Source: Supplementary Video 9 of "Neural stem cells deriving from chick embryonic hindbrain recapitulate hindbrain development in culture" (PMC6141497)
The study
The authors dissociate hindbrains of chick embryos (stage 18 HH, about 3.5 days) into single cells, grow them in culture, where they form multicellular balls called neurospheres, and examine how the spheres form, which cell types they contain and how their cells behave.

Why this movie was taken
It belongs to the live imaging of older cultures. Hindbrains were electroporated in ovo at stage 15 HH with an mCherry plasmid, harvested at stage 18 HH, dissociated and cultured for about four days before filming. Red is mCherry, a general label in cells that took up the plasmid, so not every cell need be red; grey is transmitted light. The field shows two neighbouring spheres and the space between them. The red arrow is an overlay; the right part of the frame is black and holds no image. Methods: inverted confocal, 10x objective, one capture every 5 min for up to 18 h, 38 °C. No clock or scale bar is visible in the supplied frames, and the exact duration is not stated.

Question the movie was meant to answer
How do labelled cells and their processes behave in and between neighbouring spheres over time?

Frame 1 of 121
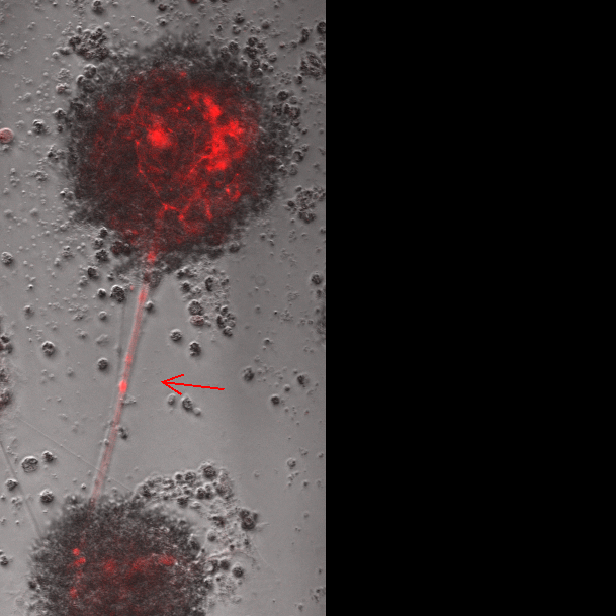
Dissociated hindbrain cells have regrouped into two dense neurospheres, now joined by a cable of cell processes. In such cultures, spheres usually contain progenitors, neurons and glia, and neurons extend axons that grow along one another and bundle into fascicles; microtubules keep each axon stiff and serve as tracks for cargo. Such a bundle can also guide migrating cells. The movie asks whether labelled cells and processes stay put or travel between spheres.

At the start the connection is already built. The cable runs straight from one sphere to the other, which suggests it is under tension, and it is much thicker than the faint single fibres crossing the dish nearby, so it is probably a fascicle of many axons. mCherry fills much of its length, so at least some of its fibres come from electroporated cells. The nearer-complete sphere holds bright cell clusters and a branching mesh of labelled processes that converges where the cable leaves; the other has fewer, dimmer labelled cells.

Partway along the cable, at the arrow, sits a compact mCherry-rich body, with fainter ones nearer the brighter sphere. It could be a migrating cell body, a growth cone or an axonal swelling; one frame cannot tell. Rounded cells and fragments outside the spheres are probably unincorporated or dying.

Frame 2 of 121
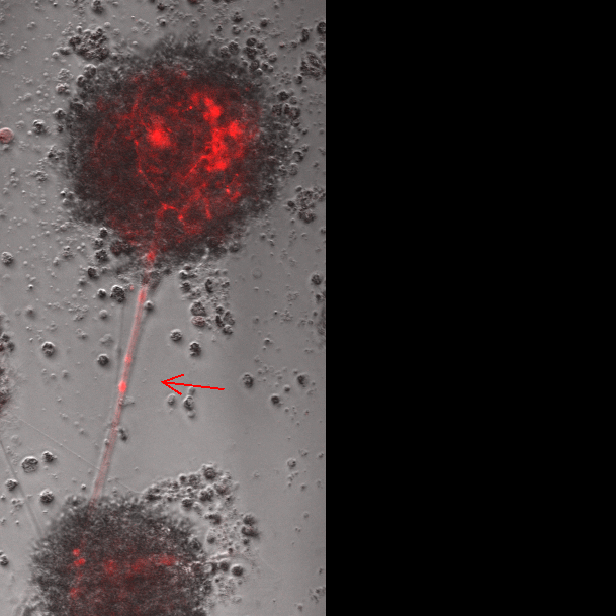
The labelled body on the cable holds its place over this single interval, about five minutes if every capture was kept, and both its compact shape and the fainter mCherry-rich bodies behind it are unchanged. That argues against a vesicle or organelle in sustained fast axonal transport, which elsewhere moves at around a micrometre per second and would have visibly shifted. Migrating neural cells and growth cones usually advance only tens of micrometres per hour and often pause, so a cell body, growth cone or stable axonal swelling all remain possible.

The cable stays straight and anchored at both spheres, and the labelled mesh keeps its pattern, so the scaffold is stable on this timescale. Only the loose material changes: beside the arrow, small rounded bodies rearrange around a granular cell, and the clump bordering the less-labelled sphere shifts slightly. This is probably blebbing or drift of poorly attached, perhaps dying cells rather than directed migration.

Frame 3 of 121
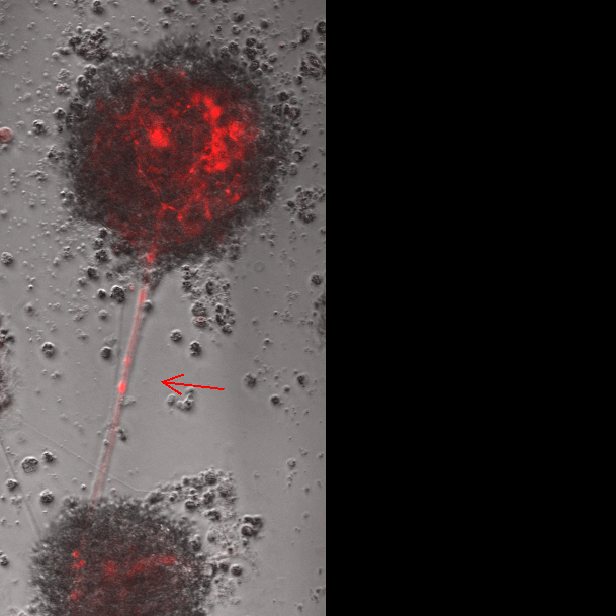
The labelled body on the cable stays put for a second interval, level with the same small cells and fragments stuck to the fascicle. Two still intervals make continuous transport less likely, but they cannot separate a paused migrating cell or growth cone from a fixed axonal swelling. The cable remains straight between its two anchors, so any forces from the spheres appear balanced for now.

The loose cells are more active. Beside the arrow, the granular cell's rounded protrusions change from a chain into a bent cluster while the cell barely travels. Such rapid reshaping fits blebbing, in which actomyosin pressure pushes out membrane that has come away from its cortex, often in a stressed or dying cell; tumbling of attached fragments is also possible. The clump bordering the less-labelled sphere draws slightly inward, perhaps through cell–cell adhesion and contraction, though passive settling could look the same.

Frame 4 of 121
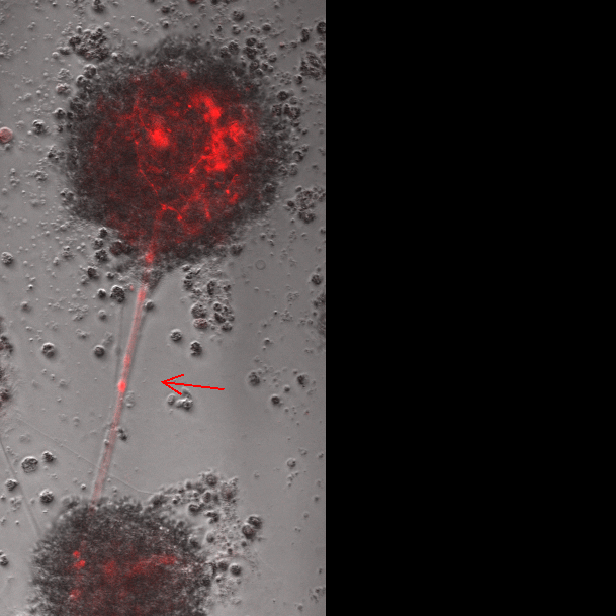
The fascicle still holds its mCherry-rich body in place for a third interval. A cell or growth cone could still be pausing, so this does not settle the body's identity, but neither it nor the fainter body behind it shows net travel toward either sphere.

The clearest change is in an unlabelled body touching the cable just beyond the labelled one. It was low and drawn to a point, and is now taller and rounder. If it is a living cell, it has probably withdrawn a protrusion, letting go at its tip while actomyosin tension pulled the membrane in; a fragment rolling against the cable could look similar. The cable does not bend as this happens, so the attachment exerts little visible pull on it.

Nearby, the granular cell's rounded lobes tighten further, and two loose cells on opposite sides of the cable shift outward in different directions. That suggests weak adhesion or individual movement rather than a shared current.

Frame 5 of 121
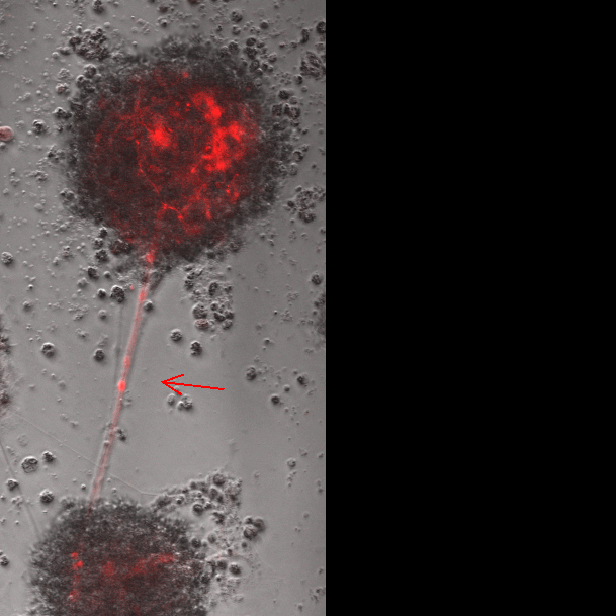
The fascicle keeps its mCherry-rich body in place for a fourth interval, so it still behaves like a paused cell or growth cone, or a fixed axonal swelling.

The unlabelled body touching the cable just beyond it has lost the tall, rounded outline it had one frame ago and is now a low, ragged remnant against the fascicle. That reversal weakens my earlier reading of a withdrawn protrusion: a bleb swelling and then collapsing as cortical actomyosin reassembles fits better, though a fragment rolling or shifting in focus remains possible. The granular cell beside the arrow also keeps reshaping, and a pale lobe now bulges beside its darker one.

The outer part of the clump beside the less-labelled sphere moves slightly away from the sphere, while cells nearer the sphere shift less. This does not support the steady inward contraction I suggested; loose adhesion, with cells jostling back and forth, is more likely. The cable remains straight, so this movement does not visibly load it.

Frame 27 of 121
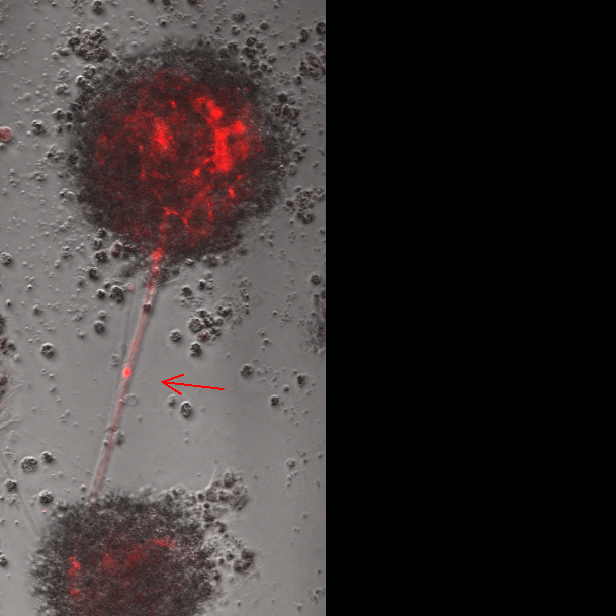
The labelled fascicle has begun sliding into the brighter sphere, carrying the mCherry-rich body with it. If every capture was kept, the body stays where it was for about the first hour and then advances a little more than its own length, so my earlier notes caught a real standstill. Over this interval the nearest fainter mCherry-rich bodies on either side of it advance almost equally. Labelled axons moving as a unit explain this most simply, with the body as a swelling or a cell fixed to them; a cell migrating along them should close on the body ahead. Loose fragments nearer the less-labelled sphere do not advance, so they are probably held by the dish or cling weakly.

The anchor at the brighter sphere first bulges toward the gap, swinging the straight cable sideways across a small cell that lay beside it, then draws back. The slide starts at about that reversal, which suggests a pull from inside the brighter sphere, perhaps axons reeled in by actomyosin and motors.

The less-labelled sphere mainly turns: its labelled clusters rotate by roughly 10–15°, mostly in the first hour, with the flank beside the loose clump swinging toward the gap. The cable joins the other half of that sphere and would tend to turn it the opposite way, so compaction of the clump probably drives the turn. The sphere's near margin edges only slightly closer.

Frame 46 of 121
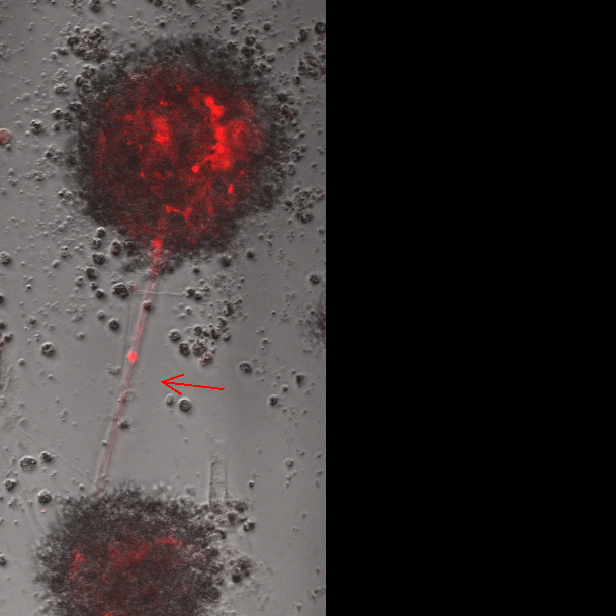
The brighter sphere keeps taking up the fascicle. Over about 95 minutes, if every capture was kept, the labelled cluster at the cable's anchor is drawn deeper into that sphere, and the mCherry-rich body advances about one and a half times its own length with the fainter mCherry-rich bodies on both sides of it still at the same spacing. This supports labelled axons sliding as a unit, perhaps reeled in by actomyosin and motor-driven tension, over a cell migrating along them.

The less-labelled sphere follows only about a third as far as the body, so the far end of the cable must be stretching or drawing fibre out of that sphere, which probably still grips the dish. A dark cell touching the cable nearer the brighter sphere hardly moves as the labelled axons slide past it, so it is probably held by the dish. The dark fragment beyond the arrow looks advanced here, but it was in its old place one capture earlier, so this is a brief jump of something loosely attached.

Fine unlabelled processes have also appeared: one crosses the cable near the brighter sphere, and a parallel pair projects from the other's margin where the clump has drawn back. The first may be new outgrowth; the pair could be outgrowth or retraction fibres left by withdrawing cells.

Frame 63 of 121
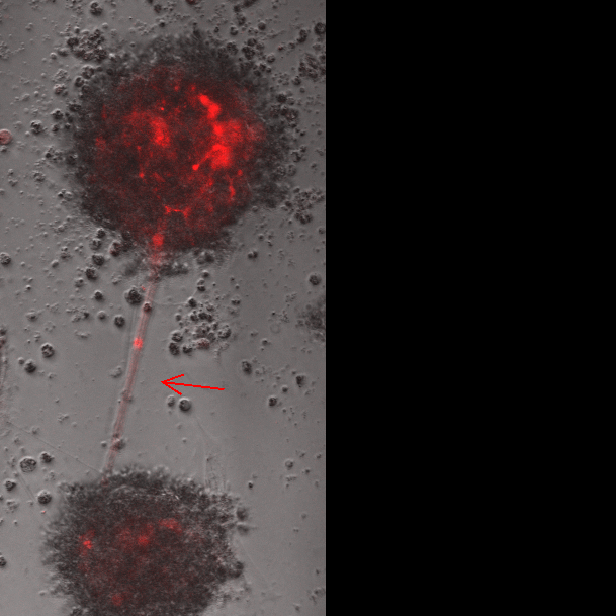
The less-labelled neurosphere now gives way and is drawn toward its neighbour. Over about 85 minutes, if every capture was kept, its margin, cable anchor and internal mCherry-labelled clusters all shift that way with little turning, and they speed up during the last half hour. The brighter sphere barely moves, so the shortening is lopsided, probably because the less-labelled sphere grips the dish less firmly or has just released some adhesions. Loose cells along its flank also pull in, so compaction may contribute. The fascicle stays straight as it shortens, fitting axons that contract or are reeled in under tension.

The mCherry-rich body speeds up at the same time, advances nearly as far as that sphere, and keeps its spacing to its fainter neighbours within about a third of its length. Cable and sphere therefore move together, and towing accounts for the body's motion without migration. Loose material does not share it: the pale fragment beyond the arrow stays behind and a dark one farther along slips back toward the less-labelled sphere, so neither is firmly fixed to the sliding axons.

The parallel processes are now partly overtaken by the advancing margin, and a fine fibre runs from them toward the rounded cells near the arrow, perhaps new outgrowth.

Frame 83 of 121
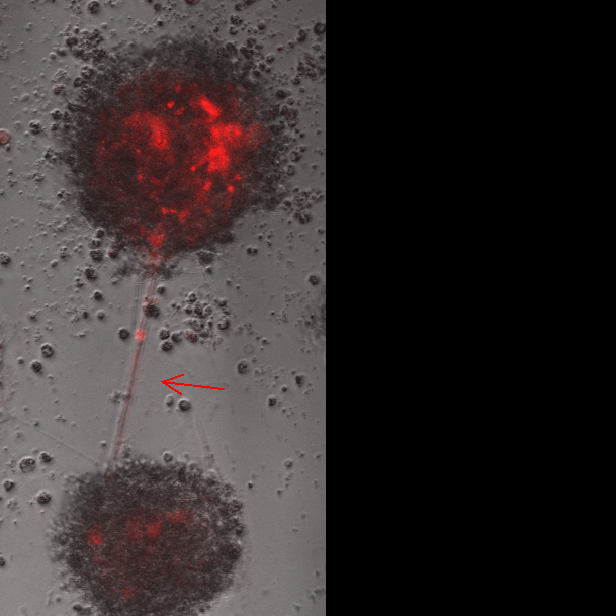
The less-labelled neurosphere finishes its rapid advance and then almost stops. If every capture was kept, most of the shift toward its neighbour falls in the first half hour or so of this 100-minute interval; for about the next hour its margin hardly moves. The sphere also shifts somewhat sideways and rounds up, its ragged flank becoming smoother as outlying cells are drawn in. Traction by the fascicle, compaction through cell adhesion and cortical actomyosin are probably acting together, and the pause suggests that remaining adhesions balance the pull. The cable stays straight, and the advancing margin reaches a fragment near its base.

The mCherry-rich body slows with the sphere and the fainter body behind it keeps nearly the same spacing, again fitting towing. Its label has begun to dim slightly.

Loose cells also gather at the fascicle. A granular cell edges toward it, then moves onto it within a single interval; sudden detachment or adhesion explains that jump better than steady crawling.

The parallel processes and oblique fibre have converged into one thicker strand, probably by zippering, in which axon shafts stick together and close like a zip when adhesion outweighs tension (in olfactory axons, PMC5478281). This favours axon-like processes over simple retraction fibres, though tension could also pull such fibres together.

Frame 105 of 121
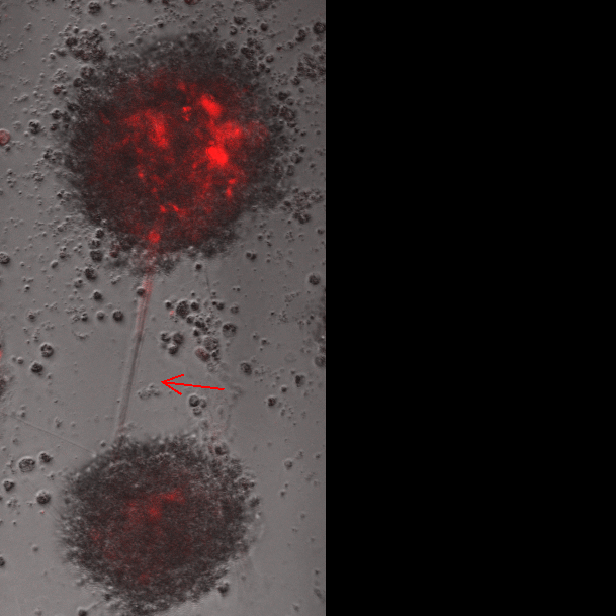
The labelled axons in the fascicle lose their mCherry while the bundle itself survives. If every capture was kept, a dark gap opens in the label between the body and the less-labelled sphere soon after this interval begins and widens both ways over about an hour. The mCherry-rich body dims and spreads where it is, while the stretch between it and the brighter sphere brightens by a similar amount for a while, as if its contents spilled along the axon. It does not travel to the anchor: the bright spot there was already present and hardly changes. About midway, a bright labelled cell or cell group on the cable's side of the less-labelled sphere loses most of its label within one capture, while other clusters stay bright. Sudden membrane rupture would explain that, and the labelled axons may belong to that dying cell, though no connection is visible.

Unlabelled fibres still form a straight cable, and the less-labelled sphere resumes its approach, its margin and central clusters advancing together, so tension does not depend on the lost fibres alone. The sphere also turns by about 14°, its flank with the converged strand swinging toward the neighbour. Its far edge pulls in, exposing fine fibres that are probably left as adhesions release.

That strand is now weakly labelled and reaches toward the loose cells, which a fine process from the brighter sphere also approaches, perhaps the start of a second bridge.

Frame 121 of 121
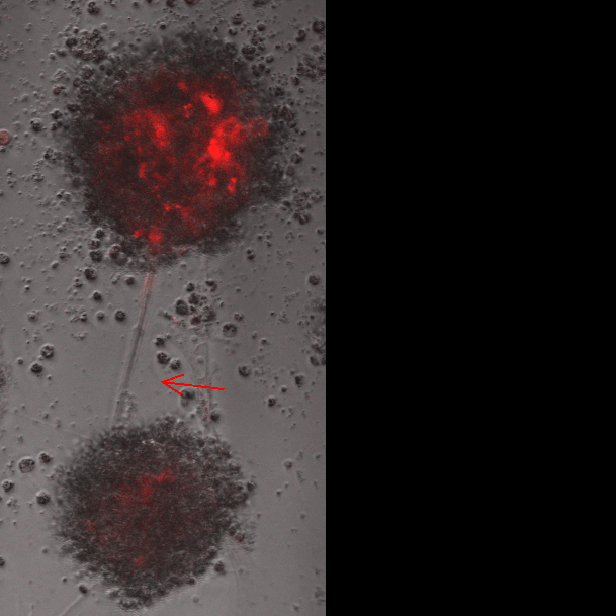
The fascicle shortens a little further while a second bridge becomes clear. Over about 80 minutes, if every capture was kept, the less-labelled neurosphere's near margin and most internal mCherry-labelled clusters shift toward its neighbour and slightly sideways, and the sphere turns further in the same sense, by roughly 8°. Its flank with the second strand again swings toward the neighbour, as expected if that strand now also pulls, though compaction could turn the sphere too. Its trailing side leaves fine fibres and a few protruding cells behind, probably because some adhesions resist the pull.

The weakly labelled strand has gathered from a loose fan into straight fibres that run into the loose-cell clump, and a very faint process continues from there to the brighter sphere. Together they form a nearly continuous bridge, which supports my earlier guess and suggests that axon-like processes met, adhered and came under tension. The approaching sphere may also have helped close the gap. Loose cells collect along the new bridge, perhaps by sticking to it, and fragments again lie against the first cable.

The mCherry-rich body does not reappear. Label persists only in the stretch of the first cable next to the brighter sphere and keeps fading there, while the unlabelled fibres remain straight between the spheres, so the loss of label has not broken the connection.

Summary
Dissociated hindbrain cells have regrouped into neurospheres linked by a straight fascicle, probably of axons, that transmits pull between them. If every capture was kept, the movie spans about 10 h. For about the first hour the fascicle's mCherry-rich body stands still while the less-labelled sphere turns by about 12°. Labelled axons then slide into the brighter sphere, carrying the body with them (frames 15–83). The less-labelled sphere barely follows until about 3.5 h, moves fastest between about 4.8 and 5.6 h (frames 58–68), nearly stops until about 6.8 h, then approaches to the end, turning again by about 20°. The brighter sphere stays nearly in place, probably because it grips the dish better. Axonal tension, aided by compaction and release of adhesions, is the likeliest cause, though force was not measured. From about 7 h (frame 84) the labelled axons lose their mCherry and the body fades where it is, but the cable stays straight. By frame 121 a second, weakly labelled bridge nearly spans the gap.

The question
The movie answers partly. A partly labelled, straight connection persists and shortens as one sphere approaches the other, and a second bridge assembles late through a clump of loose cells (frames 105–121). Labelled clusters in the less-labelled sphere move and turn largely as one pattern. Between the spheres, the mCherry-rich body travels slowly toward the brighter one. The authors' caption describes a cell migrating on the cable. The body does move toward that sphere, but the nearest fainter mCherry-rich bodies on either side advance almost with it up to frame 83, so it is mostly or wholly carried by the labelled axons. It does not reach the anchor: it dims and spreads on the cable between about frames 88 and 98, and the bright spot at the anchor was there from the start. Whether it was a cell body or an axonal swelling is unresolved.

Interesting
First, the sphere advances in steps: quickly, then pausing, then steadily, and the body on the cable speeds up and slows with it. Adhesions may resist axonal pull until they release. I am fairly sure of the steps, less of the cause. Cutting the fascicle by laser, or inhibiting myosin II, while tracking adhesions would test it.

Second, from frame 1 to 83 the visible cable between the body and the brighter sphere shortens by about half, while the stretch on the other side stays about as long or lengthens slightly. Since neighbouring marks move with the body, axons are probably reeled in at the brighter sphere. My confidence is fairly high for the sliding, moderate for the mechanism. Photobleached marks along the axons, with a nuclear marker for the body, would test it.

Third, label disappears from the cable around the time that a bright labelled cell or cell group in the less-labelled sphere loses about two thirds of its signal in a single 5-minute capture (frames 90–91). Rupture of a dying neuron and degeneration of its axon could explain both, but no connection between them is visible, and the axonal loss starts about half an hour earlier, so confidence is low to moderate. The bundle survives and the sphere keeps approaching, so unlabelled axons probably carry much of the load. A membrane-integrity dye and a second axonal label would test this.

